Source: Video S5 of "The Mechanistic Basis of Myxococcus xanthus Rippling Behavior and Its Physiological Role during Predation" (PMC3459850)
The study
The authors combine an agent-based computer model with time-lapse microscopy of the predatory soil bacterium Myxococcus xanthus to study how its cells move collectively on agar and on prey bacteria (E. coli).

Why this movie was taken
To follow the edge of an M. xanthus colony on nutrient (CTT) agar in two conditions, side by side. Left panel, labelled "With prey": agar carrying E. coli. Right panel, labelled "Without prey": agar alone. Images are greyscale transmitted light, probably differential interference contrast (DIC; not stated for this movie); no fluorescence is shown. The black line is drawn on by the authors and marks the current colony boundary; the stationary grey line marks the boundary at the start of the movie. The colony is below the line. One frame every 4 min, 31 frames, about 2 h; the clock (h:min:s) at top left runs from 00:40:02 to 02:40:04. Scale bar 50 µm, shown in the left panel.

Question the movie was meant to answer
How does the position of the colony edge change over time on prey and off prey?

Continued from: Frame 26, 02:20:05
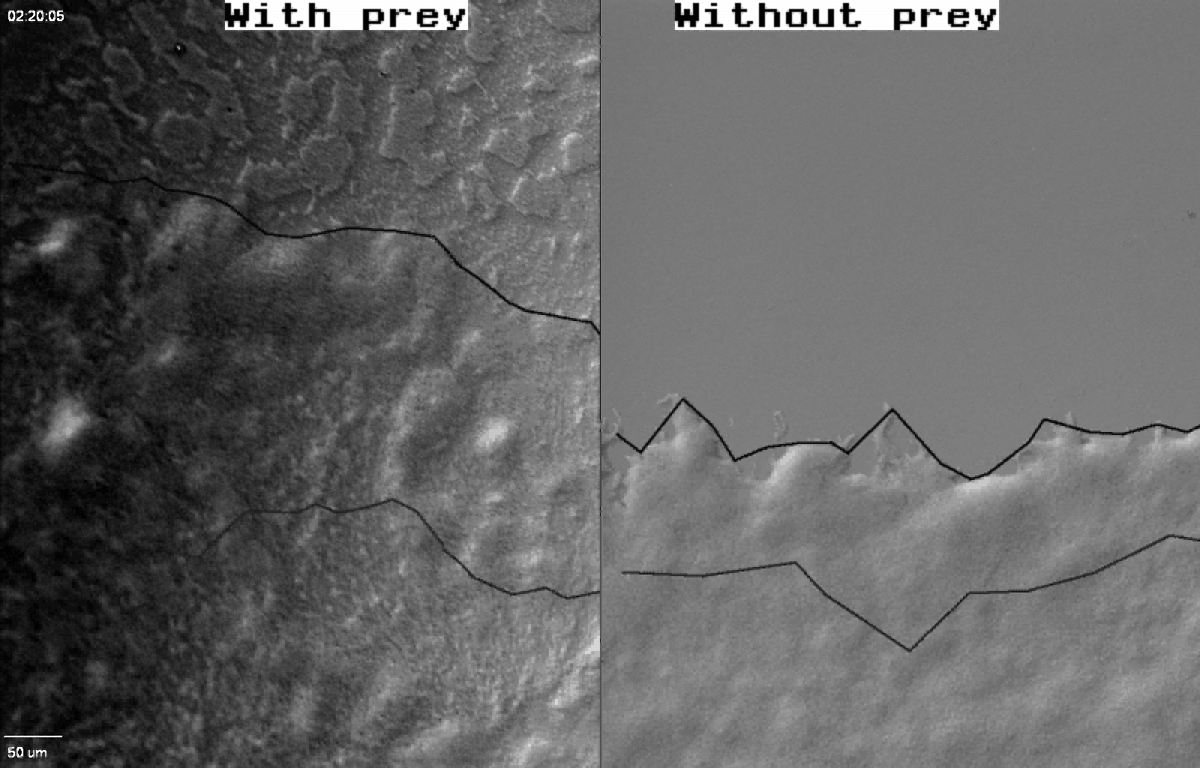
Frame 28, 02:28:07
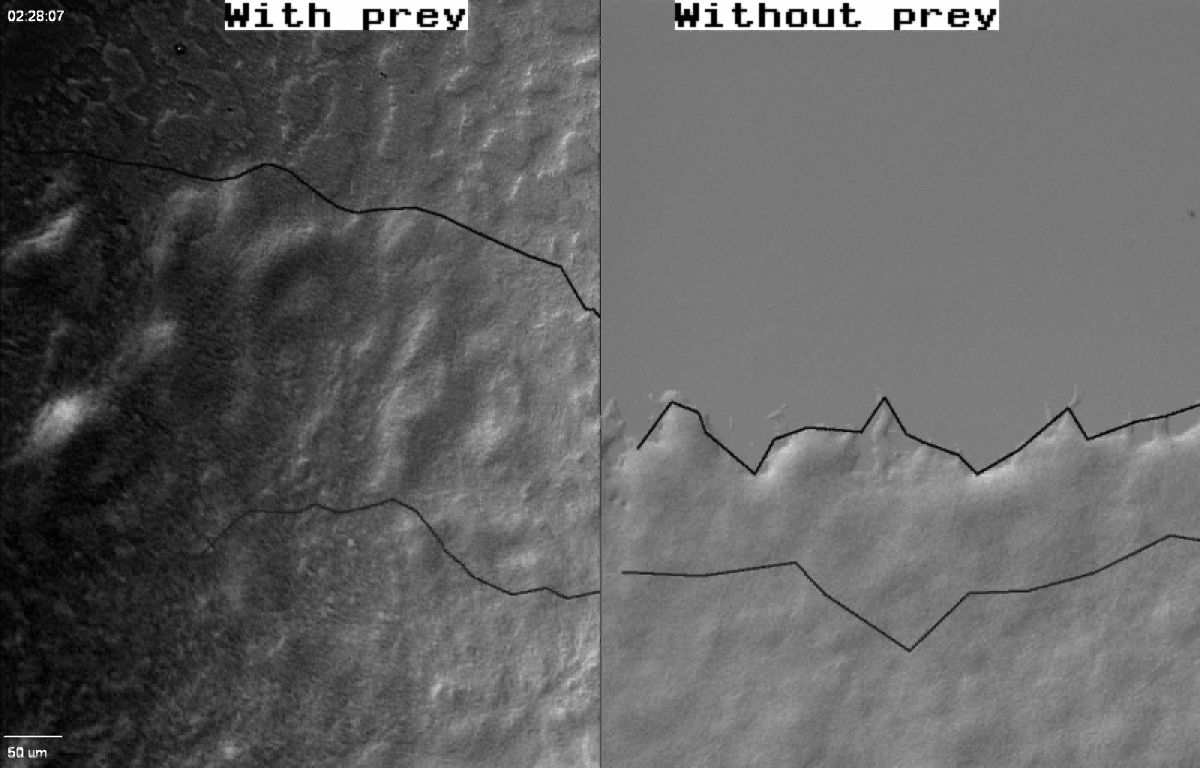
The swarm on prey keeps driving into the lawn. Most of its traced front gains about 15-55 µm, taking the total to roughly 265-335 µm relative to the lawn. The limit of undisturbed lawn retreats by a steadier 15-30 µm, so part of the late jump in the line recovers earlier fallback. Clump outlines ahead of the trace have softened, perhaps because cells or fluid are already reaching them, perhaps through focus.

Behind the front, predator cells rebuild pile-ups at nearly the same sites. The bright mound beside the arc fades by 02:24 and a broader one returns within about 10 µm, while the arc breaks into streaks; with a third ridge, these lie about 60-75 µm apart. Closer to the central front, a diffuse swell becomes an arched crest with a dark trough beside it. The fading mound could be a ripple crest passing, but most structure near the front keeps its pattern over 4 minutes, which favours pile-ups of aligned cells there.

Without prey, the edge mostly gains 0-17 µm, with similar fallbacks that may be tracing error. The thick sheet now fills much of the agar between the slender leading groups, probably by cohesive motility; total gains over the agar are about 70-135 µm outside the notch.

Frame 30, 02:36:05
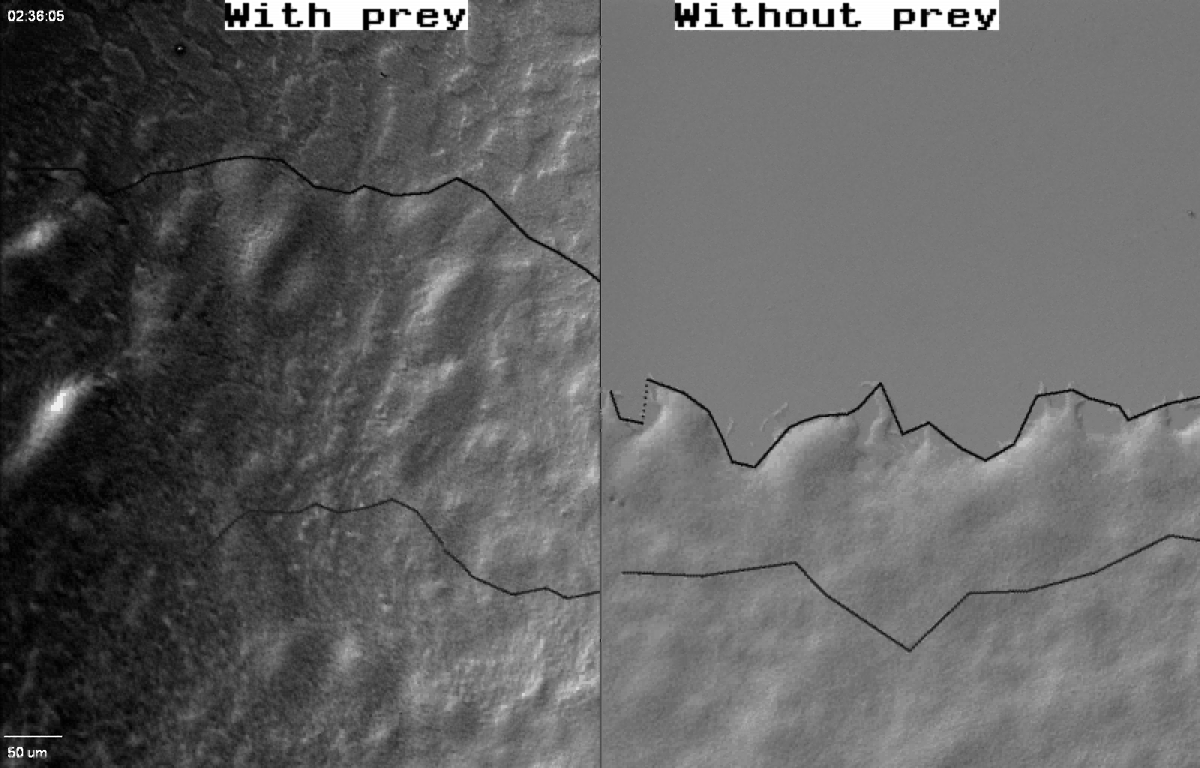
The swarm on prey makes a slower net gain, about 5-40 µm over most of the front. The well-lit edge of the trace falls back by 02:32 and then more than recovers, while the limit of undisturbed lawn there keeps retreating, so predator cells did not withdraw; the dark-side fallback is also doubtful. Total traced advance is roughly 280-365 µm relative to the lawn.

Behind the front, predator cells reshape the broken arc into a short, compact ridge, while the bright dark-side mound stays within about 10 µm and lengthens toward the front. The arched crest near the central front straightens into a forward-pointing ridge and trough at nearly the same place. These lasting structures look like pile-ups or streams of aligned cells. Deep behind the starting boundary, mounds rise where gaps lay 4 minutes earlier, continuing an alternation in which the pattern resembles itself more after 8 minutes than after 4. Ripples are thus more plausible in the older, fully invaded layer than at the front.

Without prey, most of the edge gains 0-30 µm, totalling about 70-150 µm over the agar outside the notch. Near one pair of slender groups the trace jumps over 30 µm but encloses agar still thinly covered or bare: cells have bridged the gap before filling it.

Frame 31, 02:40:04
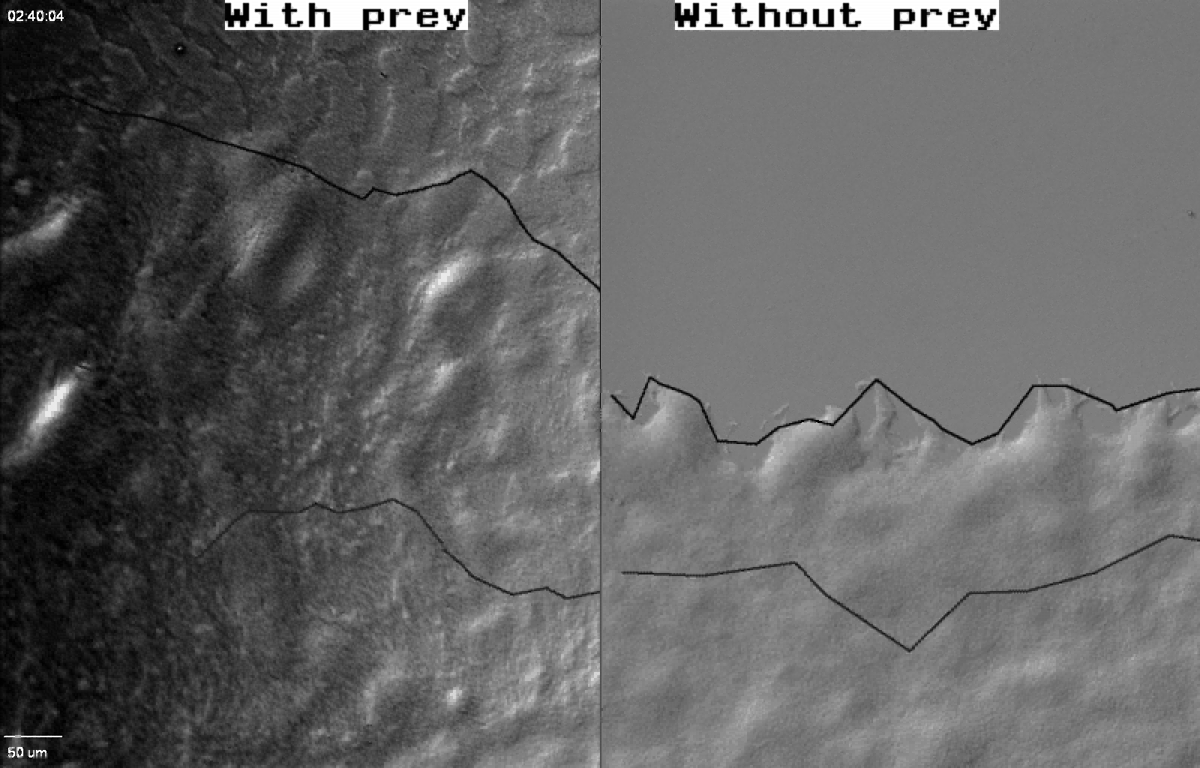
The swarm on prey shows little reliable new advance: its central and well-lit front shifts within about 10-15 µm either way. The dark-side trace leaps 45-70 µm, probably a redrawn boundary, since over 10 µm/min is well above the roughly 4 µm/min of single cells on agar (PMC2230681).

Behind the front, predator cells gather two diffuse ridges into brighter mounds about 80 µm apart, while two mounds deep behind the starting boundary vanish and others appear tens of micrometres away. The deep exchange is one more turn of a pattern that tends to reverse in 4 minutes and return in 8. A rippling swarm filmed for the same study shows a similar alternation, recurring in about 8-10 minutes, and the prey-free sheet shows none, so the cells there are probably rippling, although no crest can be followed. The slowly changing ridges near the front remain better explained as pile-ups or streams.

Without prey, cells gain mostly 0-20 µm; larger jumps again enclose gaps between slender groups, and small rafts still lie ahead of the trace.

Over two hours, allowing for image drift, the traced fronts have gained about 280-370 µm on prey and 90-155 µm off it outside the notch; the limit of undisturbed lawn retreated 250-315 µm by 02:36. The difference is at least twofold. Prey thus coincides with faster spread; altered reversals are a plausible cause, though a wetter or softer lawn is not excluded.

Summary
*Myxococcus xanthus* spreads as a cohesive sheet. From other work, pili pull cells along in groups, adhesion complexes drive single cells, and reversals cancel much of each cell's travel; motility accounts for about 90% of swarm expansion on nutrient agar (PMC2230681). Both swarms moved outward. At 00:40 both were thick sheets.

By 01:28 the traced front on prey had advanced about 75-145 µm. The swarm replaced granular *E. coli* lawn with a smoother, undulating layer, consistent with penetration and lysis, though killing was not resolved. The trace reached about 175-250 µm by 02:00 and 280-370 µm by 02:40. Near the front, cells gathered into ridges and mounds that changed slowly, some lasting tens of minutes. Deep behind the starting boundary, a patchier pattern came to reverse from frame to frame and partly return after 8 minutes, clearest from 02:00 on, which is probably rippling.

Without prey, slender groups led and thick lobes followed. They bridged the starting notch, which was still partly open at 01:28 and nearly filled by 02:00. That front had gained about 90-155 µm outside the notch by 02:40. Fallbacks and jumps of the trace on prey reflect boundary placement: the limit of undisturbed lawn retreated far more evenly.

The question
Both colony edges advance through the movie, and the edge on prey moves at least twice as far: about 280-370 µm in two hours against 90-155 µm, or roughly 2.3-3.1 versus 0.8-1.3 µm/min. These figures allow for image drift, which moved the prey-free view about 22 µm outward and the prey view about 11 µm inward, so the raw picture understates the difference. The limit of undisturbed lawn gives a lower 250-315 µm by 02:36, because predators were already ahead of the first line drawn. The lead is visible at 01:28, clear at 02:00 and largest at 02:40, when even the slowest well-lit stretch on prey exceeds every prey-free stretch outside the notch.

The movie answers the positional question clearly for these two colonies, although exact steps are uncertain because the authors drew the boundary and the dark side is poorly defined. It does not show why prey speeds spread: cell reversals are unresolved, there is no replicate, and lawn wetness or stiffness could contribute.

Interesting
1. *E. coli* clumps ahead of the front broaden gradually from compact patches at 00:40 to rimmed plateaus, plain by 01:44, while holding their positions. Prey may be growing on CTT, or wetting and focus may alter their outlines. I am fairly sure of the change and unsure of its cause. Fluorescent prey, growth-arrested prey and a predator-free lawn would separate these.

2. The swarm on prey shows two patterns. Near the front, ridges some 50-80 µm apart hold their place over 4-8 minutes, as crowded, aligned streams would. Deep behind, mounds and gaps swap in 4 minutes and return by 8, much as in a rippling swarm filmed for the same study; the prey-free sheet shows no such alternation. The contrast is fairly secure, the identification as ripples probable. Imaging every 10-20 s with sparse fluorescent cells, plus reversal-defective *frz* mutants, would test it.

3. Without prey, slender groups cross agar first and the thick sheet fills between them, clearly at 02:20 and 02:40. Leaders may lay slime trails or pull neighbours through pili. The sequence is quite certain, the mechanism a guess. Pilus-deficient *pilA* mutants and slime labelling could distinguish these.

